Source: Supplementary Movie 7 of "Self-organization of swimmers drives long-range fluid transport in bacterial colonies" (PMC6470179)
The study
The authors film motile cells of flagellated bacteria at the edges of colonies and of liquid drops on agar, and ask how the cells arrange themselves and move there and what physical factors are involved.

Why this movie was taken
To look at motile cells alone, without the sessile part of a colony. Proteus mirabilis KAG108 cells, all constitutively expressing GFP, were collected from the leading edge of an expanding colony, washed, resuspended in motility buffer with 0.002% Tween 20, and placed as a 1 µL drop on 2.0% LB agar with Tween 20 (an "artificial colony"). This is a single-panel epifluorescence view of the drop edge through a 40x objective; bright rods are GFP-labelled cells. The drop edge runs along the bottom of the frame, with the drop interior above it. Recorded at 30 frames per s, with the clock printed from 0.03 to 2.67 s. Scale bar 20 µm.

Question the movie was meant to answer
How are motile cells distributed, oriented and moving at different distances from the edge of the drop?

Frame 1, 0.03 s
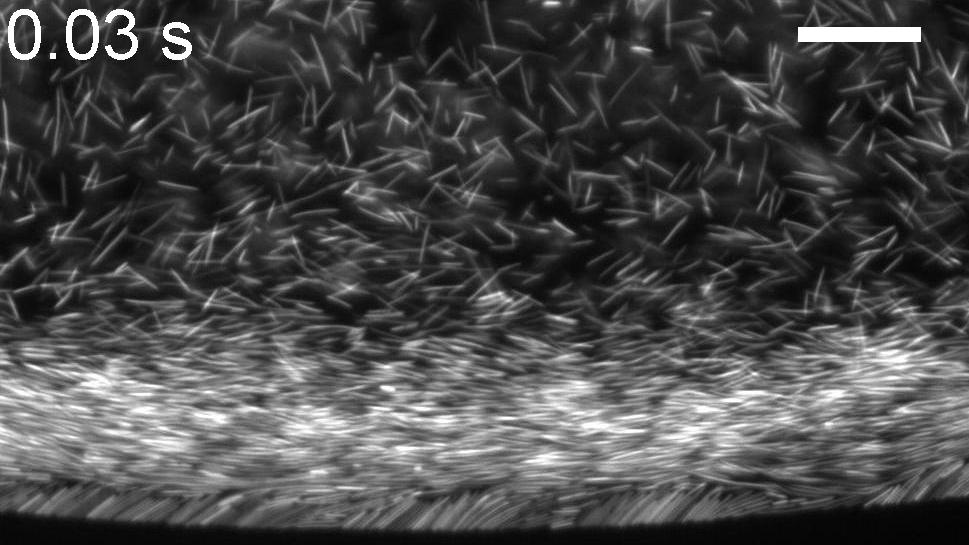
The system is a thin wedge of fluid on agar, filled with swimming *Proteus mirabilis*. Each rod is normally driven by rotating flagella distributed over its body, which push against liquid, so a cell can swim only where the fluid is deep enough. At the drop's rim the liquid surface slopes down to meet the agar, and cells are squeezed between the two. The sessile colony is absent and the clip lasts under 3 s, so growth cannot contribute to what happens in it; motility, crowding, confinement and fluid flow are what remain. The movie probes how these set cell position, alignment and movement with distance from the edge.

The population is already sorted into zones. At the rim, a strip about 6 µm wide, roughly one cell length, holds closely packed cells lying side by side and slanted to the edge, probably as a single layer pressed into the thinnest part of the film. Just inside, a crowded belt about 25 µm wide holds cells mostly parallel to the edge. Its stronger GFP signal suggests cells stacked in deeper liquid. Further in, cells become sparser and point in all directions, some out of focus and so at other depths. A single frame cannot show which cells are moving.

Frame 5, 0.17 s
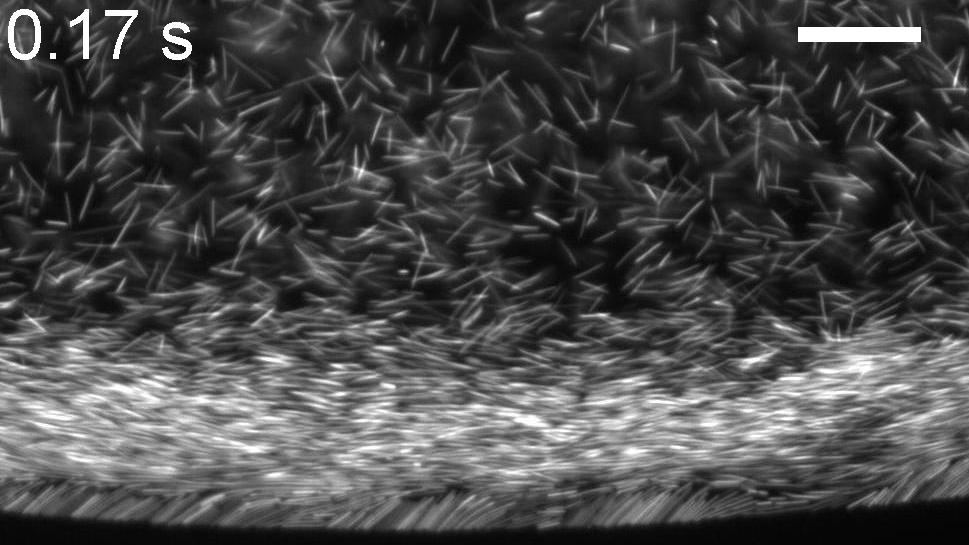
The zones differ in motility as well as packing. Rim cells slide together along the edge without changing slant: the bundles, and one small misaligned group between them, all shift about 2.4 µm clockwise around the drop as displayed in 0.13 s, near 18 µm/s. The film there is thin, but it does not pin them; their flagella or the surrounding flow still move them.

Directly beside them, belt cells stay edge-parallel while running along the edge in both directions at once. Near the rim the two streams travel at roughly 60–70 µm/s clockwise and about 90 µm/s counterclockwise; in the belt's inner half both slow to nearer 55–60 µm/s. Alignment without a shared direction is what crowding and a sloping surface would give, because they fix a cell's axis but not which end leads. Opposed streams can pass in a film several cells deep. Bright clusters that form and disperse within about 0.03 s are probably such cells meeting and parting.

Farther in, some trackable cells shift about 3 µm in 0.13 s, roughly 20 µm/s, on differing headings. That fits individual swimming better than a uniform flow, though local currents may add to it.

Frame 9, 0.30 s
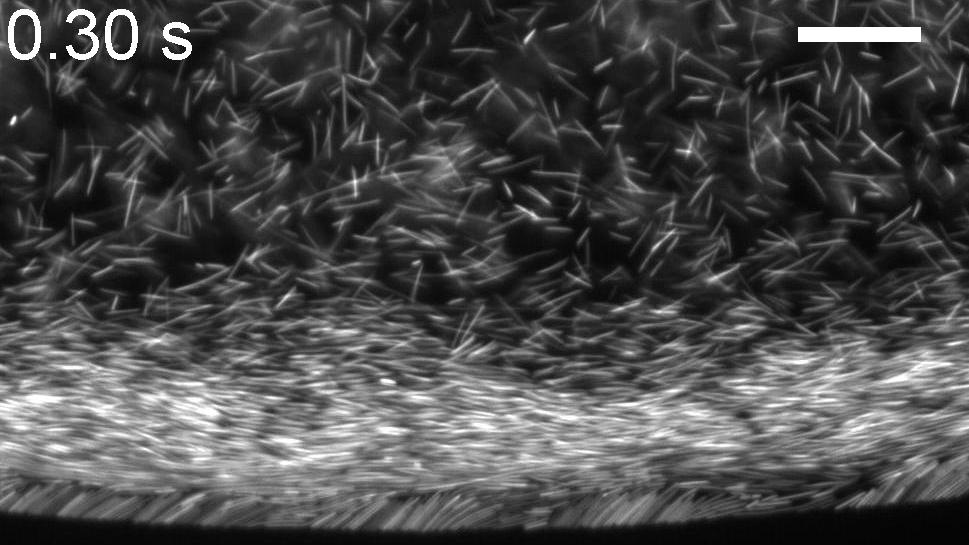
Cells that meet the inner margin of the belt at a steep angle do not keep that orientation for long. One small group standing nearly perpendicular to the edge keeps its place for about 0.07 s, then loses its steep outline, and by 0.30 s mostly edge-parallel cells occupy the spot. Either those swimmers were turned by neighbours and the shallowing liquid, or they left or were covered; the crowding hides which. A second steep group persists and shifts roughly 3 µm toward the rim, so the margin is open to incoming cells, and alignment probably has to be continually re-established there.

Within the belt, at least two bright spots stay fixed while the surrounding pattern of rods changes from frame to frame. They are probably cells or debris stuck to the agar, so the belt's opposed streams slide past them rather than moving as one solid raft. Interior cells still have mixed headings. The slanted rim bundles slide another 2.3 µm clockwise at about 17 µm/s, so theirs is a steady drift.

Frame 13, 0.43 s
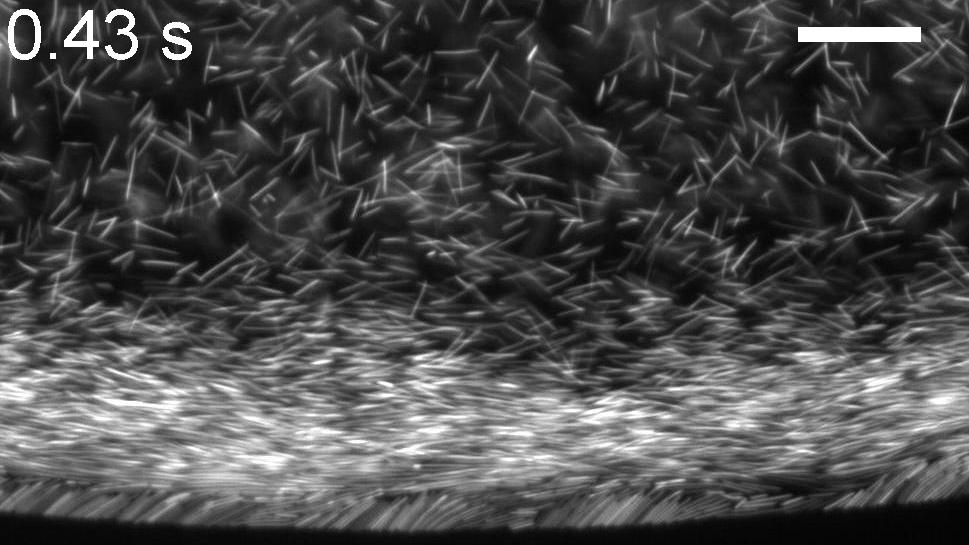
The inner margin of the belt appears to exchange cells in both directions, so the belt is probably a population in turnover rather than a one-way trap. One isolated cell, nearly perpendicular to the edge, advances about 3 µm toward the rim along its own long axis while keeping its angle, which is how a swimmer moves until neighbours or the sloping surface turn it. Elsewhere an oblique rod just inside the margin seems to move a few micrometres toward the drop's interior, though crossing neighbours make its identity less certain.

The steep group noted earlier has now mostly lost its outline, while a few oblique cells appear at another spot on the margin, so misalignment there is brief and local. Within the belt, a small cell-free pocket fills within about 0.03 s, as expected where edge-parallel cells run both ways at roughly 70–80 µm/s and cover 2–3 µm in that time. Belt traffic therefore has one axis but no single direction, whereas the rim bundles all slide clockwise, about 2.2 µm in this interval.

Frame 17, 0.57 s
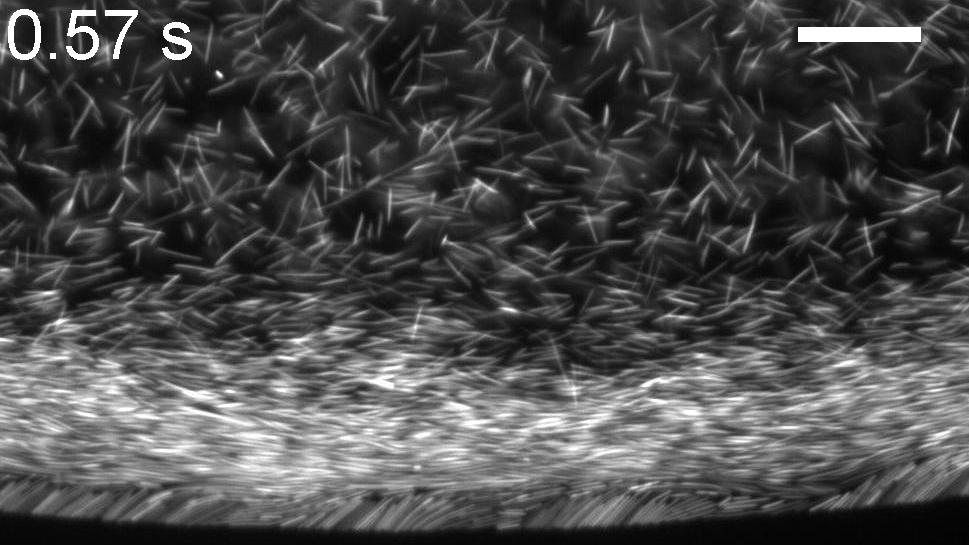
Cells swim across the belt's inner margin in both directions, and belt alignment does not turn a steep cell at once. The steep cell noted earlier advances another 3–4 µm toward the rim in 0.13 s, roughly 28 µm/s. It slips among edge-parallel neighbours and ends, if anything, slightly steeper. The liquid there is probably still deep enough for cells to pass over or under one another. Reorientation would then need deeper entry, where the film is shallower and crowding stronger.

Outward traffic is now clearer: a long oblique rod moves about 4 µm along its own axis toward the interior, at similar speed, as self-propulsion predicts. A few parallel, steep rods farther in shift together toward the rim, so brief group swimming or a local current may also act.

In the belt, a gap opens and largely closes within about 0.1 s, and a small bundle tilts, while the bright spots stay fixed. The rim bundles slide another 2.3 µm clockwise, slant unchanged.

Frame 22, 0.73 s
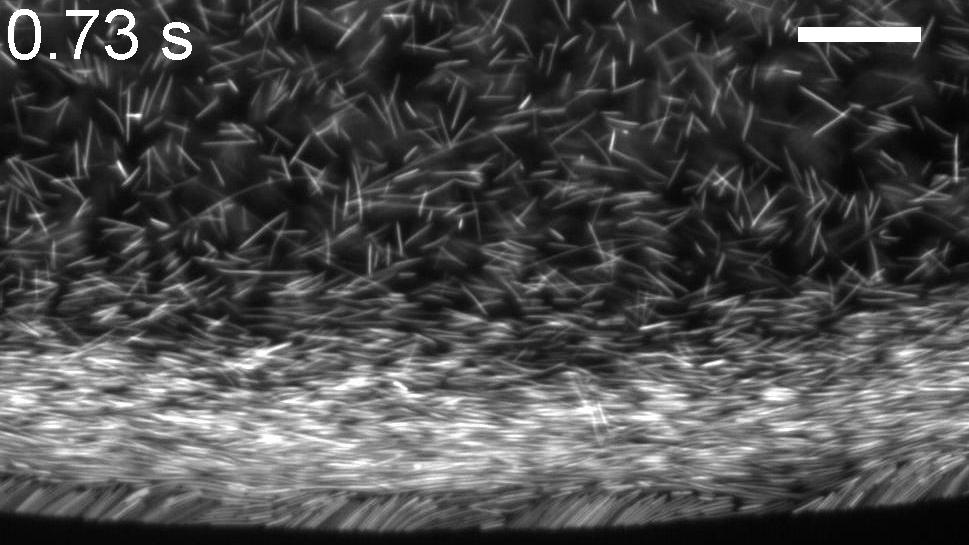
The rim bundles keep sliding together along the edge, and their posture suggests why. The misaligned group and the boundaries between bundles shift about 2.8 µm in 0.17 s, roughly 17 µm/s and clockwise around the drop as displayed. A bright spot in the belt stays put, so this is not stage drift. Cells keep their slant with outer ends leading, as if swimming obliquely against the liquid boundary, which blocks outward motion and leaves only travel along it. A shared turning bias could set the direction: *E. coli* circles clockwise at solid surfaces and counterclockwise at air–liquid ones [PMC5822344], and rim cells probably touch both. Local flow may help carry them.

In the belt, an oblique bundle relaxes toward edge-parallel. Yet the steep cells noted earlier advance another 5–7 µm, past the belt's midpoint, without turning. Deeper entry alone therefore does not quickly reorient a swimmer; these cells may be passing in a different layer.

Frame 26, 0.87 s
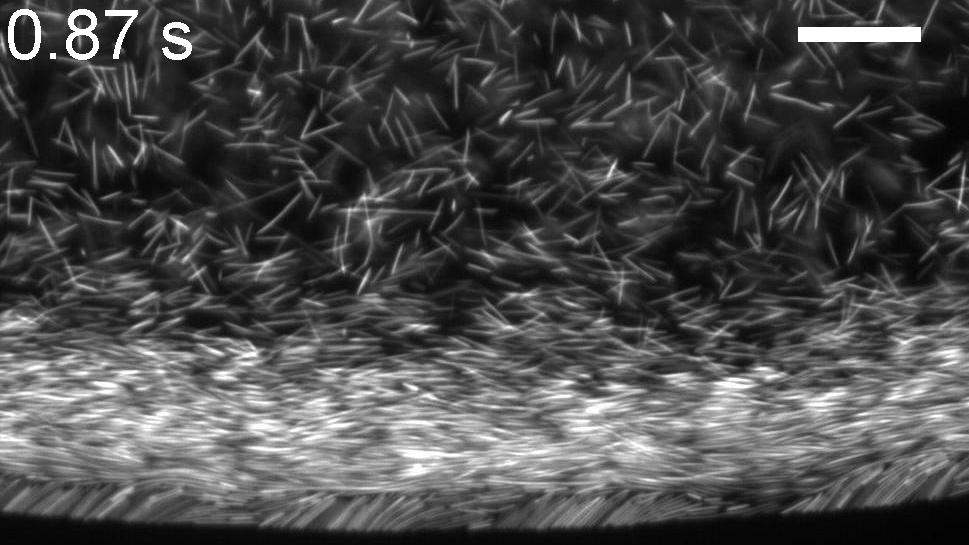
Steep entrants are turned after all once they are well inside the belt, so I correct my last note: deep entry does reorient swimmers, only with a delay. The same small group swings from about 70° to about 30° relative to the edge in 0.13 s, turning steadily, roughly 300° per second. Its advance toward the rim nearly stops, while its outer ends shift about 8 µm along the edge, counterclockwise as displayed. A lone swimmer rarely turns in place this fast, so the torque probably comes from edge-parallel neighbours and the shallowing liquid, possibly helped by sideways shear from moving cells or fluid. A short oblique cell nearer the belt's inner margin also tilts toward the edge direction.

The turned cells thus seem to join the counterclockwise one of the belt's two streams; clockwise runners share the same belt at similar speed, about 50–75 µm/s depending on depth into it. Meanwhile the rim bundles keep sliding clockwise, about 2.2 µm, or 16 µm/s, with their slant unchanged. The rim is several times slower than the traffic beside it, as expected for cells jammed side by side. Interior headings remain mixed.

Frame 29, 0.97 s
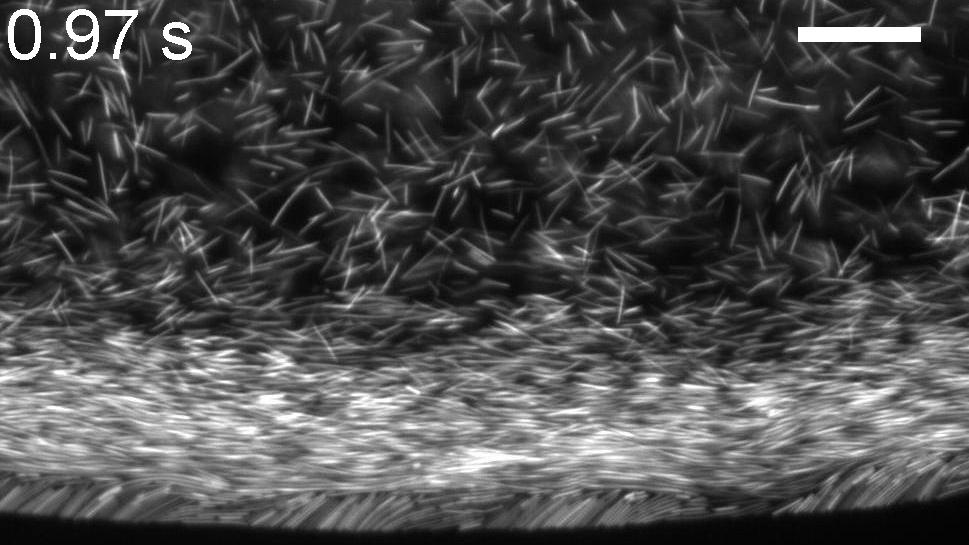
Another set of swimmers enters the belt from the drop's interior, and the shared turning recurs. Several steep cells at the inner margin advance together about 3–4 µm toward the rim in 0.1 s, 30–40 µm/s. Their similar direction and spacing suggest a loose group, possibly aided by a local current. The leading short rod tilts from roughly 70° to 50° on reaching the first edge-parallel cells, while those behind turn less. A separate lone rod, already inside the margin, travels a similar distance and tilts only about 10°. Turning therefore probably builds with contact and shear, so its delay varies between cells.

Near the rim side of the belt, a bright cluster runs counterclockwise as displayed at about 100 µm/s while changing shape. Its pace is close to that of the belt's counterclockwise stream at this distance, about 80 µm/s, so it is probably a pack of co-moving cells, with small changes in membership. Other belt cells there run clockwise at about 70 µm/s. The rim bundles continue clockwise at about 17 µm/s, slant unchanged, past a belt spot that stays fixed.

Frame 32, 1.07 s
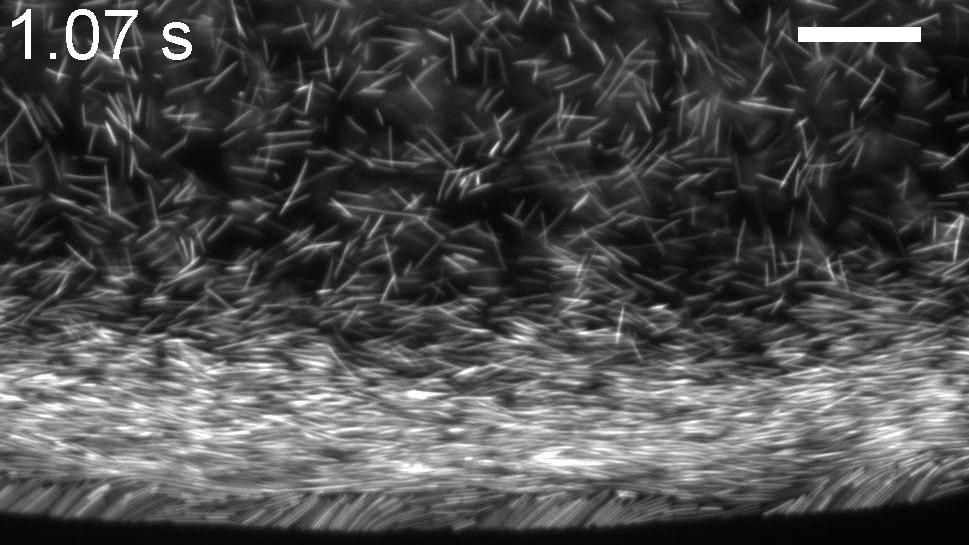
Contact with edge-parallel cells does not turn every entrant at once. The lone rod advances about 4 µm along its own long axis and deeper into the belt, yet tilts only from about 57° to 48°. Another steep rod crosses the inner margin, moving about 3–4 µm toward the rim and staying nearly perpendicular. The loose group's leading rod advances roughly 3 µm but holds near 50°, which weakens my idea that turning builds steadily with contact. Depth probably matters: a swimmer passing above or below the aligned layer would feel little torque.

The bright cluster near the belt's rim side continues counterclockwise as displayed over successive frames, still near 100 µm/s, while the neighbouring stuck spot stays put. A steady course at stream speed fits cells travelling together better than chance regrouping. It does not mean the belt flows one way, because a clockwise stream near 70 µm/s shares the same ground. Opposed cells in a thin film would shear the liquid between them. The rim bundles slide clockwise about 1.6 µm, slant unchanged.

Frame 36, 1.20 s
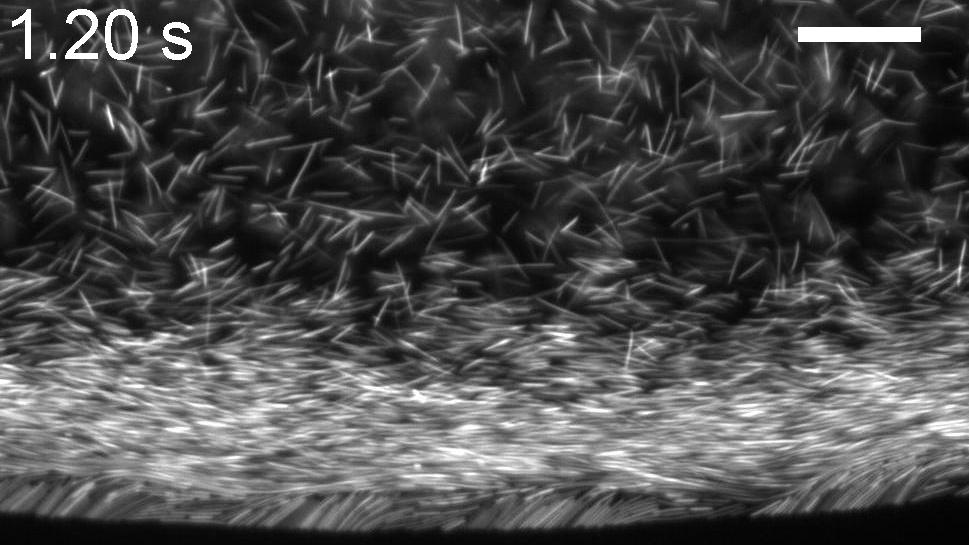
Cells keep joining the belt, and alignment still lags behind entry. The nearly perpendicular rod that crossed the inner margin advances another 4 µm or so in 0.13 s, about 30 µm/s, in small steady steps along its own axis. It rocks by only about 5° to either side, with no lasting turn, although edge-parallel cells surround it. Self-propulsion explains this path, and the rod probably swims above or below the aligned layer.

A loose row of steep cells elsewhere on the margin moves 3–5 µm toward the rim. The one reaching the aligned cells first seems to tilt to about 60°, while those behind stay steep, so local contact probably still matters.

The bright cluster near the rim loses its compact form; oblique streaks farther counterclockwise may be its remnants. A pack of swimmers would loosen like this as its members differ in speed or meet the belt's clockwise runners, so its break-up does not count against real travel. Rim bundles continue clockwise about 2 µm, roughly 16 µm/s, slant intact, while the neighbouring stuck spot stays fixed.

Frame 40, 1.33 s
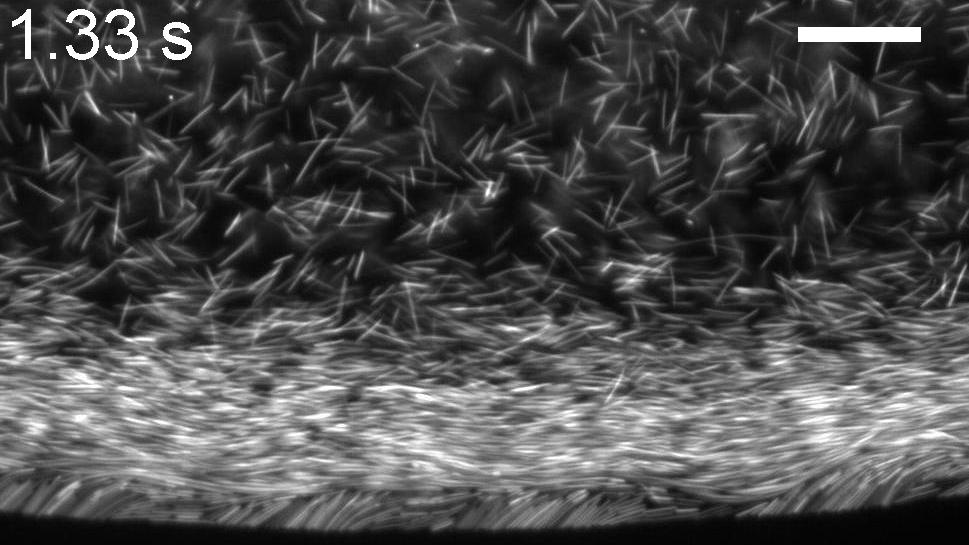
An entrant that crossed much of the belt's inner zone nearly perpendicular is now being turned, which supports delayed, uneven alignment. The rod advances about 6 µm toward the rim in 0.13 s, nearly 50 µm/s, faster than before and nearer the pace of the belt cells it is joining. It tilts from about 80° to 60°, with its outer end swinging clockwise as displayed, opposite to the group that turned earlier. A single steady shear would tend to turn cells the same way. With belt cells running both ways, an entrant can be turned into either stream, and its initial lean, its neighbours and local flow probably decide which. The turn starts as the rod nears the denser part of the belt, suggesting that it now meets aligned cells or shallower liquid.

Nearer the interior, another rod moves about 5 µm toward the rim but steepens from roughly 65° to 85°, so approaching the margin does not by itself align a cell. Rim bundles continue clockwise about 2 µm, slant unchanged.

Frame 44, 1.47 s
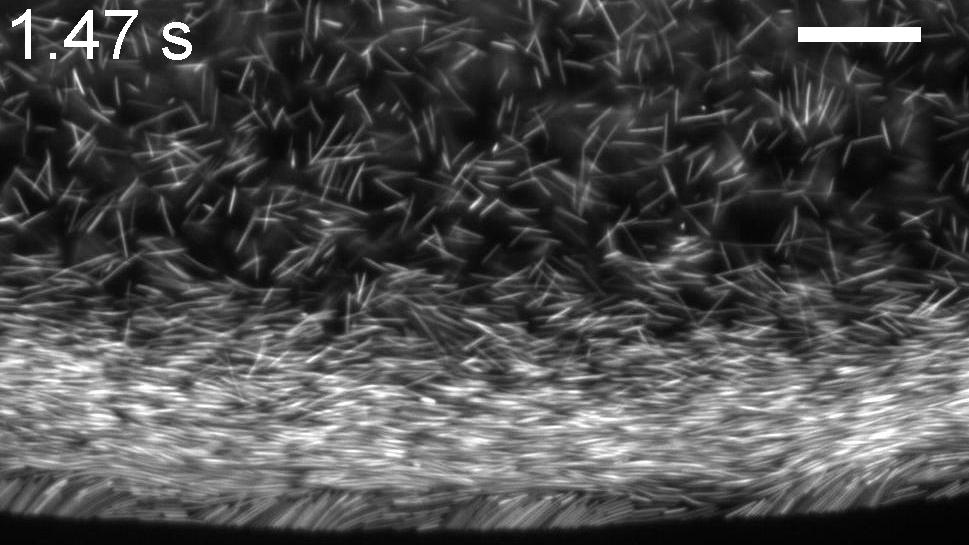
Alignment is partly a group process: a long rod at the belt's inner margin turns together with its neighbours. It tilts from about 78° to 52° to the edge in 0.13 s, at first slowly and then faster, while advancing roughly 4–5 µm. Beside it, several cells line up at a similar oblique angle and fan out along its flank. Contact and the flow between close swimmers would couple their turning in this way.

The coupling is short-ranged, because other steep entrants about 10 µm away advance 2–4 µm toward the rim and stay nearly perpendicular. The long rod's outer end swings counterclockwise as displayed, so turning direction still varies between entrants. The rod that was turning clockwise advances another 3 µm by 1.40 s, then becomes indistinguishable among belt cells, so its final angle is unknown.

One compact bright cell or cluster in the belt creeps counterclockwise at only about 6 µm/s past a fixed spot. It is far slower than the edge-parallel cells around it, which run both ways at tens of micrometres per second, so it is probably a weak swimmer or partly stuck. Rim bundles slide clockwise about 2 µm.

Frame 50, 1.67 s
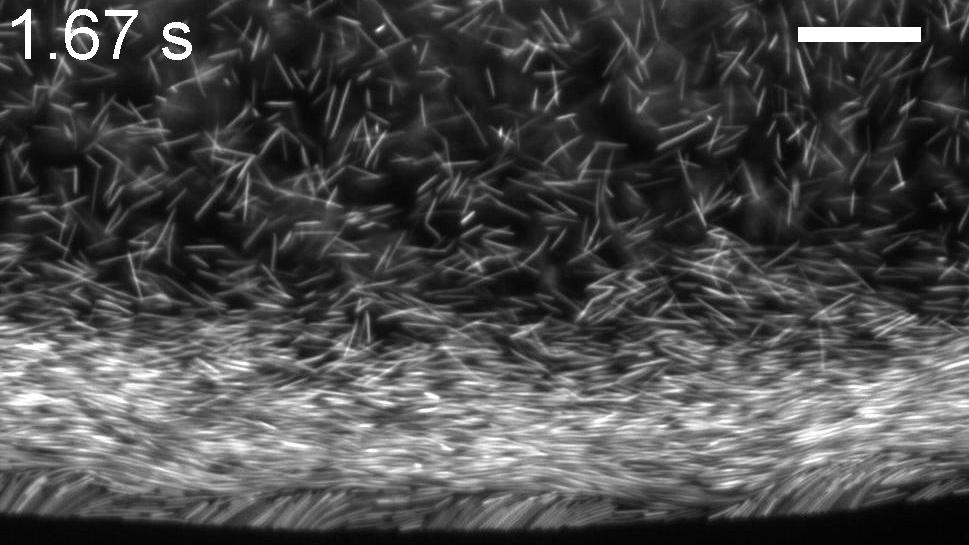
The belt's inner margin can also lose alignment as a group, so earlier notes on entrants being turned toward the edge tell only half the story. A raft of perhaps ten cells lies within about 15–20° of the edge at first, then swings to roughly 35–40° between about 1.53 and 1.63 s and spreads into a loose fan. The raft shifts some 4–5 µm toward the drop's interior, about 25–35 µm/s, leaving a darker, thinly populated gap on its rim side. Self-propulsion could carry it outward once tilted, though a local current or cell exchange may contribute. In other dense suspensions, swimmers that push fluid out along their axis make aligned rows prone to buckling; that probably happens here, where crowding and confinement weaken.

Deeper in the belt, most cells stay edge-parallel, so the disruption is local. Rim bundles continue clockwise about 2.5–3 µm, near 15 µm/s, slant unchanged, while a belt spot stays essentially fixed.

